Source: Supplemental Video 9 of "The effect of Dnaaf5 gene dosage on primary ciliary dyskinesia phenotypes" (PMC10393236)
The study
DNAAF5 is a cytoplasmic factor that helps assemble the dynein motors of motile cilia and flagella. The authors made C57BL/6 mice carrying a patient-derived missense allele (C498F, "MIS") or a null allele of Dnaaf5, and compared allele combinations across tissues with motile cilia or flagella.

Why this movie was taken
It is one of three sperm-tracing movies, one each for WT/WT, WT/MIS and MIS/MIS males. This one shows sperm from WT/MIS males (one normal and one missense allele). Sperm from the cauda epididymis were recorded for computer-assisted sperm analysis on a Hamilton-Thorne system (logo in frame). Single panel; sperm appear bright on a dark background, with no fluorescent marker described. The coloured lines and dots are overlays from the tracking software; the paper does not give the meaning of the colours or of the blue rectangle. Whether 8-bromo-cAMP was added here is not stated. Frame interval and scale are not given.

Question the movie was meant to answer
Do sperm from males with one missense copy of Dnaaf5 move, and if so, how many and along what kinds of path?

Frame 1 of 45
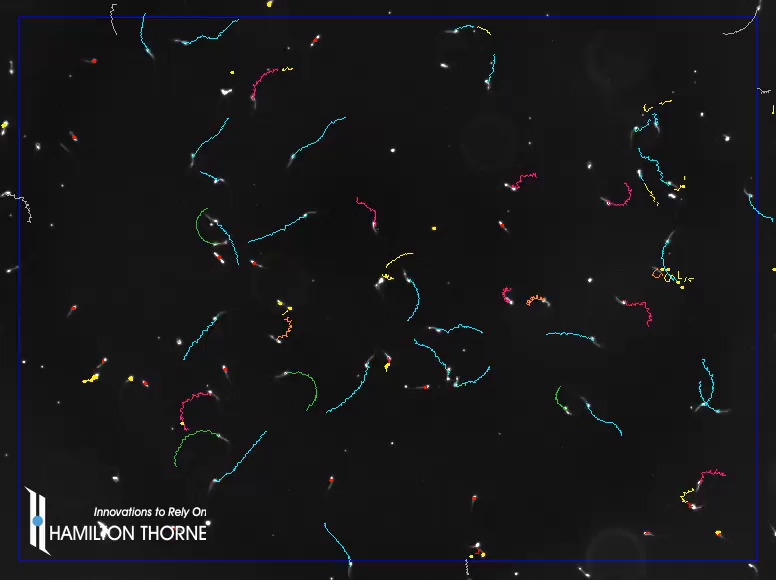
These are mature mouse sperm from the cauda epididymis, where sperm are stored and become able to swim. Each flagellum is built around a 9+2 axoneme, whose outer and inner dynein arms use ATP to slide neighbouring doublet microtubules and bend the tail. DNAAF5 acts earlier, helping to assemble those dyneins in the cytoplasm of developing germ cells. Mature sperm make little new protein, so the beat reads out how well the motors were built. Because spermatids share products through cytoplasmic bridges, sperm carrying either allele probably had access to normal DNAAF5. The test is whether one normal copy supplies enough working motors.

Many of these WT/MIS sperm appear able to swim: the tracker has assigned extended paths to dozens of heads, which a population lacking functional dynein should not produce. Some paths are long and nearly straight, others arc. A straight path need not mean a symmetric beat: in other work, mouse sperm that roll around their long axis swim straight with a lopsided beat, while those that do not roll circle [PMC4354980]. Fine zigzags probably record the head swinging with each tail stroke, and several tightly wiggling paths gain little ground. Other sperm carry only a dot, suggesting little or no progress. Since full paths are already drawn, this frame alone cannot show when that movement occurred.

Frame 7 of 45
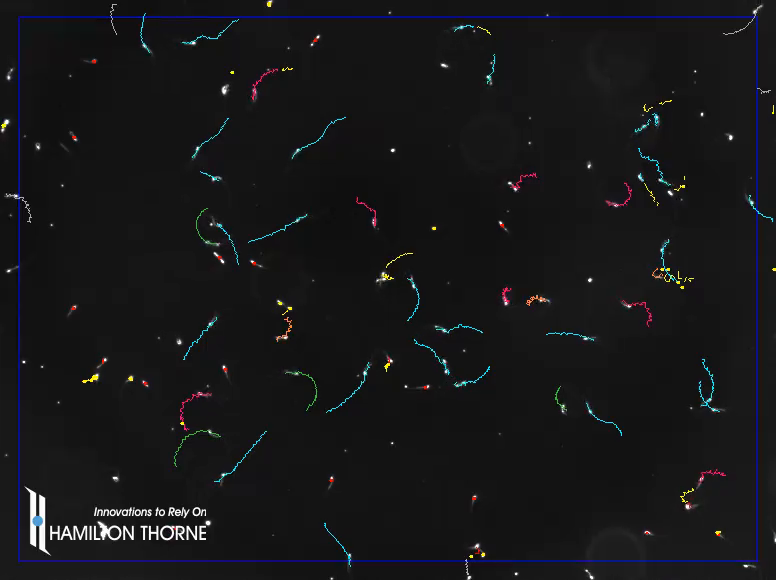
Many WT/MIS sperm are actively swimming. Over these few frames their heads advance about a head length or more, each along its own path with the flagellum trailing. Bends that travel from the base to the tip of the tail probably provide this push, which requires enough assembled dynein to slide the doublets in alternation. The movement settles the timing left open earlier: these sperm begin at one end of their drawn paths and move inward, so the lines mostly show where they are about to go.

Sperm on both straight and arcing paths advance, so curvature reflects the direction of thrust more than a failure to swim. Those on tightly wiggling paths shift less, as expected if much of the stroke swings the head sideways. Neighbouring sperm marked only by dots stay in place, so fluid drift cannot explain the swimmers' varied directions. These stationary cells may be dead, damaged, stuck to the chamber or short of working motors; this movie alone cannot tell which.

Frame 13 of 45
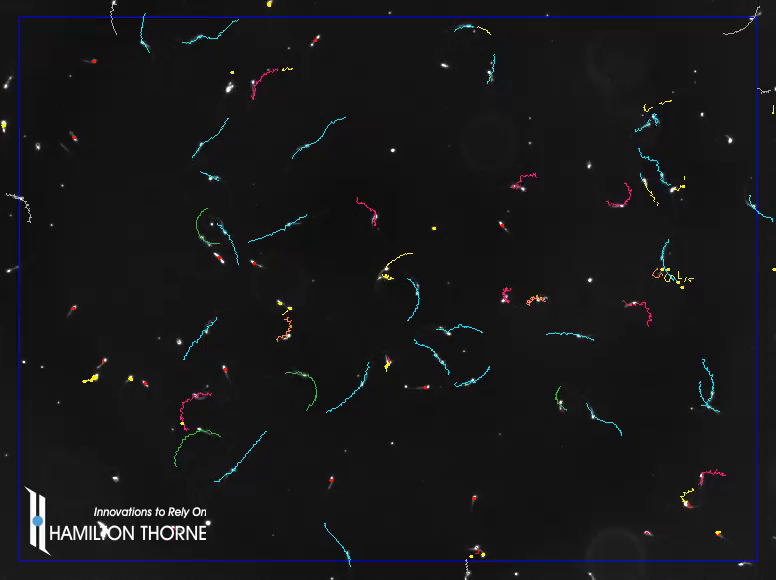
The WT/MIS swimmers keep going at a fairly steady pace, each adding roughly another head length along its path. At sperm scale viscosity overwhelms inertia, so a cell stops almost as soon as its flagellum does. Continued progress therefore means the assembled dyneins are still cycling on ATP, supplied in mouse sperm largely by glycolysis along the tail, with mitochondria in the midpiece contributing.

Sperm on arcs continue turning the same way, which fits a persistent asymmetry in the beat without regular rolling to cancel it, perhaps from flagellar calcium signalling or a bent neck, rather than random reorientation. The sperm on the tight, jagged paths near mid-field shift about but gain little ground, so some of their motors work even though the strokes propel them poorly. Near the upper left, an unusually bright body, perhaps two sperm stuck together, spreads open and closes again while creeping forward by most of a head length. At mid-field, one sperm begins to pull out of a bright cluster, its head leading and its tail still lying over the rest. Contact between sperm can thus hide or hamper motion, and lack of progress is not the same as lack of dynein activity. The dot-marked sperm remain still.

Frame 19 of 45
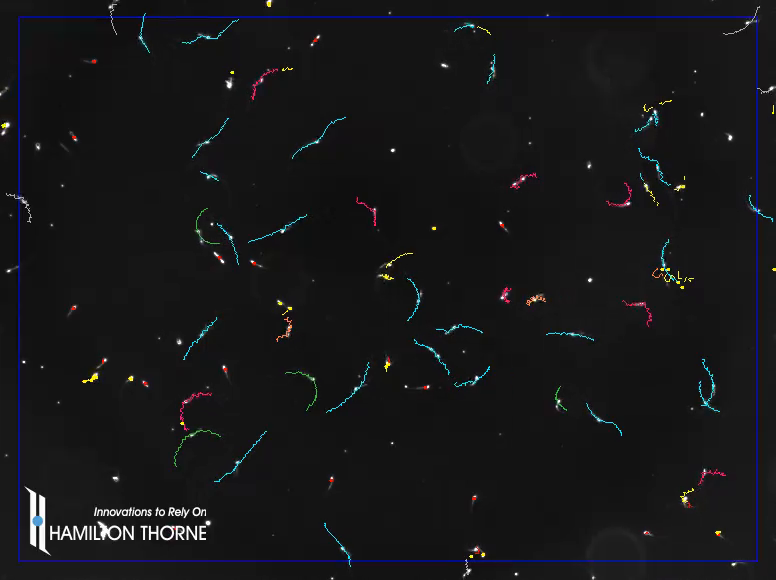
The motile WT/MIS sperm sustain their beat, moving about another head length on both straight and curved paths with no visible loss of pace. The arcing swimmers now show that the bias differs between cells: two neighbouring sperm in the lower left of the field curve in opposite senses, which a rotating current would not produce. In other work, mouse sperm that do not roll circle clockwise or counterclockwise according to which face of the flat head is toward the viewer [PMC4354980]. The same one-sided beat could therefore turn these two cells either way, although the head face is not resolved here.

Some sperm on jagged paths advance as far as the smooth swimmers, so the earlier link between wiggling and poor progress holds mainly for the tightly knotted paths. One jagged-path cell right of centre swings its axis through nearly a right angle before moving along its new heading. Large, uneven bends or an isolated roll could do this; its motors evidently work, but early hyperactivation cannot be told from an irregular beat. At mid-field, the sperm leaving the bright cluster draws its tail clear and swims off on an arc while its companion stays behind, so that contact was reversible. The dot-marked sperm remain in place.

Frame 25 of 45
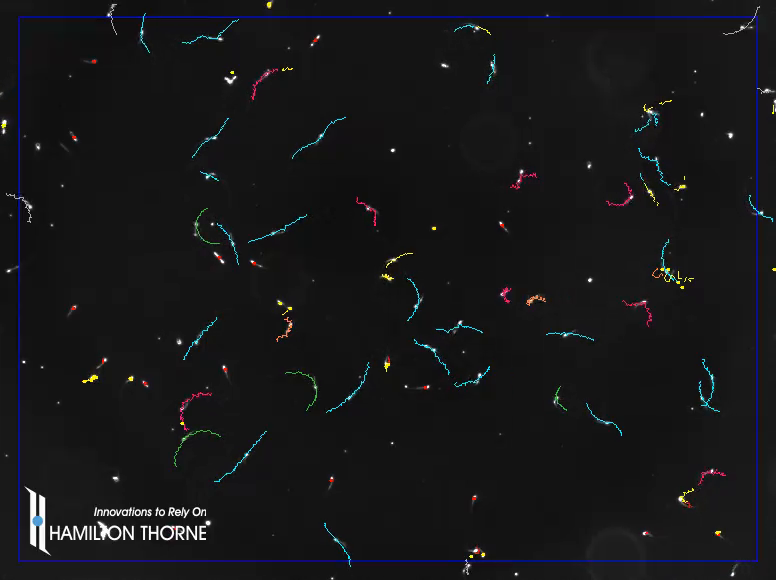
The progressive WT/MIS sperm keep converting dynein-driven sliding into forward thrust: straight swimmers advance about another head length, and the arcing cells in the lower left continue in their opposite turning senses. Each cell's beat bias has therefore persisted across these intervals, as expected of a property of its own flagellum or posture.

Other active cells combine turning with slower progress. The jagged-path sperm right of centre rotates further, until its axis stands across the next stretch of its path, while still gaining most of a head length; large or uneven bends, or a roll, could rotate it. Near the upper left, the bright body opens from compact to V-shaped and moves forward about half a head length, so it is not held in place. Its two limbs point ahead while the vertex trails, which fits two sperm stuck together better than one tethered cell, although the heads are not clearly resolved. In the upper right, two swimmers on separate paths converge until their heads overlap. Most dot-marked cells still hold position, so the sample remains a mixture of progressive, poorly progressive and apparently immotile sperm.

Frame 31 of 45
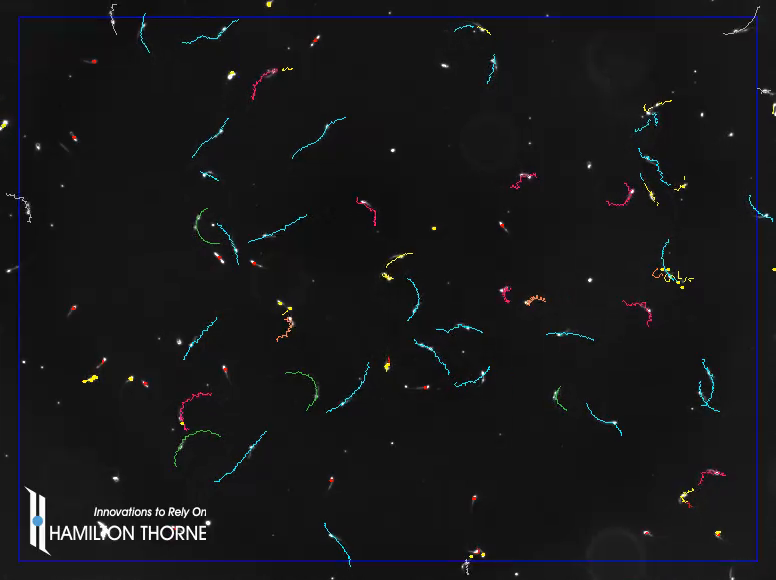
The bright body near the upper left reverses its earlier change: its V closes by about mid-interval and it stays mostly compact, while still creeping forward by about half a head length. Opening, closing and slow advance together fit two attached sperm that keep beating but pull less effectively than free ones; a single bent, weak swimmer remains possible. Either way its dyneins probably work. In other work, mouse sperm do attach loosely to one another [PMC4354980], though there such groups could progress faster, so attachment alone need not explain the slow pace. In the upper right, the two sperm whose heads met separate again, so contact does not always lead to sticking.

Right of centre, the jagged-path sperm swings back through about a right angle and now lies along its path, again gaining most of a head length, so it can reorient both ways without stopping. Meanwhile the progressive WT/MIS sperm gain roughly another head length, and the arcing cells keep their opposite turning senses, so neither the motors nor their fuel supply shows signs of failing in this short recording. Most dot-marked cells remain still. One normal copy therefore supports sustained swimming in many sperm, but whether the motile fraction is reduced needs the WT/WT comparison.

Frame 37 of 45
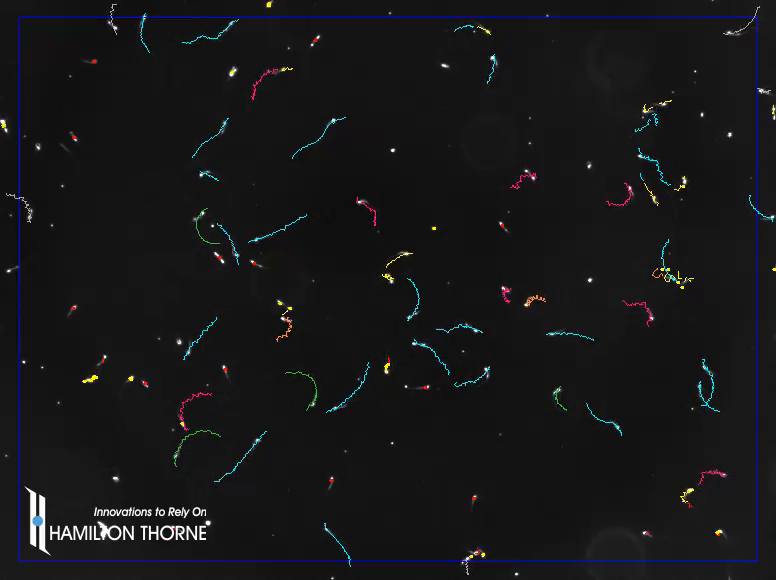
The progressive WT/MIS sperm are still swimming, but not all at the same rate. Long-path straight swimmers advance about another head length, while a sperm on a short path in the upper left of the field gains less than half as much. Its whole drawn path is also about a third as long as its neighbours', so this is probably a lasting difference rather than a pause. A lower beat frequency, smaller bends or drag against the chamber could slow it. Having fewer working dyneins is another possibility, but sperm speeds also vary in normal males, so this cell cannot be attributed to the missense allele.

Arcing sperm keep their individual turning senses. Right of centre, the pivoting jagged-path sperm tilts away from its path again and gains rather less than a free swimmer, and a nearby sperm on a knotted path shifts about near its end; both spend much of their motor work on turning or side-to-side motion. The bright upper-left body stays compact but keeps creeping ahead by about half a head length, so its advance does not depend on the V opening at that moment. Most dot-marked cells remain still.

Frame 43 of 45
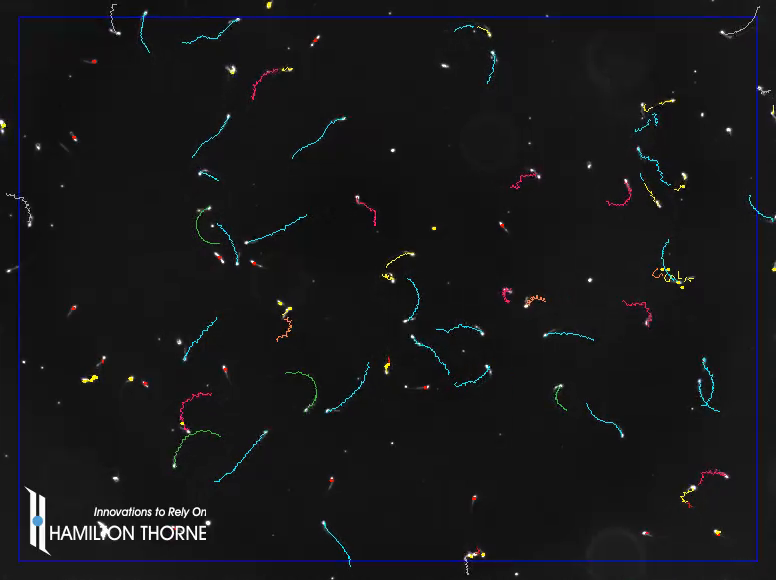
The progressive WT/MIS sperm sustain their flagellar beat almost to the end of the recording, and many now sit at or near the far ends of their drawn paths. Their dyneins have evidently kept cycling throughout, with no general fading of the swim. The slow sperm in the upper left also reaches the end of its much shorter path, supporting a lasting difference in propulsion rather than a brief pause.

An arcing sperm left of centre has turned through roughly half a circle and now heads nearly opposite to its starting direction. A persistently one-sided beat therefore costs net displacement even when thrust is maintained, so a curved path does not mean weak motors. The bright upper-left body spreads open again as it creeps forward, so its opening recurs, as expected if flagella are still bending within it. Sperm on knotted paths still shift with little gain, and most dot-marked cells remain still. One normal copy clearly permits sustained swimming in many sperm, but this mixture alone cannot show whether reduced DNAAF5 function explains the nonprogressive ones.

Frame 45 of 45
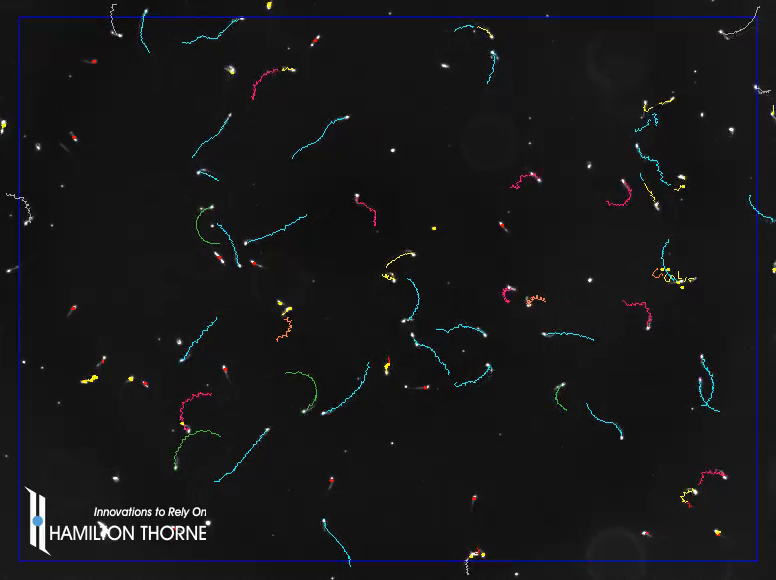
The WT/MIS sperm are still swimming when the recording ends. Over this shorter interval, the straight swimmers gain roughly a third of a head length, in step with their earlier pace, so the axonemal dyneins show no sign of running down. The slow sperm in the upper left still gains less than most of its neighbours, and the arcing cells in the lower left keep turning in opposite senses. Near the upper right, a bright cell swings its axis with little travel, another sign of motor activity without useful thrust. Most dot-marked cells remain still.

Dozens of sperm with one normal Dnaaf5 copy can therefore sustain swimming, along straight, arcing or jagged paths. That fits the mainly recessive inheritance of primary ciliary dyskinesia: in one human family, carriers of a different DNAAF5 (HEATR2) mutation had about half the normal protein in blood-derived cells, against about 3% in a patient [PMC4168999]. Sharing of DNAAF5 among spermatids probably helps too. A subtler dosage effect, such as fewer or slower swimmers, remains possible and needs comparison with WT/WT and MIS/MIS males.

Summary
DNAAF5 helps assemble axonemal dyneins while sperm develop. In mature sperm, those motors use ATP to slide doublet microtubules and bend the flagellum, so swimming reads out how well they were built. WT/MIS sperm swim from frame 1 to frame 45. Their heads advance along tracks drawn in advance, and progressive cells gain about a head length every six frames with no slowing. Around frames 7–19 one sperm pulls free of a bright cluster at mid-field and swims off. By frame 19, neighbouring arcing sperm are turning in opposite senses. By frames 37–45 many heads reach the far ends of their tracks, and one arcing cell has turned through about half a circle, so motors and fuel supply show no visible exhaustion. Other cells pivot, wiggle with little gain, or stay still. The bright upper-left body repeatedly opens into a V (frames 1–5, 20–27 and again at 43) and closes, while creeping forward about three head lengths in all, roughly half the pace of a typical swimmer. It is probably two sperm stuck together, or one weak swimmer, and it is not tethered in place.

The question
Yes, sperm from males with one missense copy move. Counting cells at the field edges, about 45 progress by roughly three head lengths or more along straight, arcing or jagged paths, with long, fairly straight or gently curved paths most common. About ten more move with little gain, and about 15–20 dot-marked cells stay nearly still. Frames 1, 13, 25, 37 and 45 show this directly. In the paper's matching WT/WT recording, sperm are a similar mixture, with no more and no faster swimmers than here if frame rate and scale are the same; in the MIS/MIS recording no sperm progress. The movies answer clearly whether WT/MIS sperm move and along what paths, but only partly how many: some dots may mark debris, cells overlap, and each genotype is one field. Whether one missense copy mildly reduces motility needs calibrated speeds and several males.

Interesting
1. Neighbouring arcing sperm turn in opposite senses (frames 19–45). The turning is clear; the cause is not. In other work, mouse sperm that do not roll circle clockwise or counterclockwise depending on which head face is toward the viewer, and rolling sperm swim straight even with a lopsided beat [PMC4354980]. Differences in rolling could therefore explain both the arcs and the straight paths here, though calcium-dependent asymmetry could add to it. High-speed imaging of head face and waveform, with calcium imaging, would separate these.

2. The upper-left sperm on a short track covers about a third of the distance of its long-path neighbours (frames 1–45). I am confident it is slow, but not that DNAAF5 is responsible. Incomplete product sharing between spermatids, reported for another sperm gene, Spam1 [PMC1201170], could make sperm differ by allele, though normal variation is as likely. Sorting slow and fast sperm and genotyping them would test this.

3. A jagged-path sperm right of centre swings its axis through about a right angle one way (frames 13–24) and back again (frames 24–31), yet moves roughly three to four head lengths overall, a little more than half what straight swimmers gain. The swings are clear; their cause is not. Isolated rolls, which abruptly redirect mouse sperm [PMC4354980], uneven bending or early hyperactivation could each produce them. Waveform analysis with and without capacitation, plus dynein-arm staining or electron microscopy across genotypes, could distinguish these.

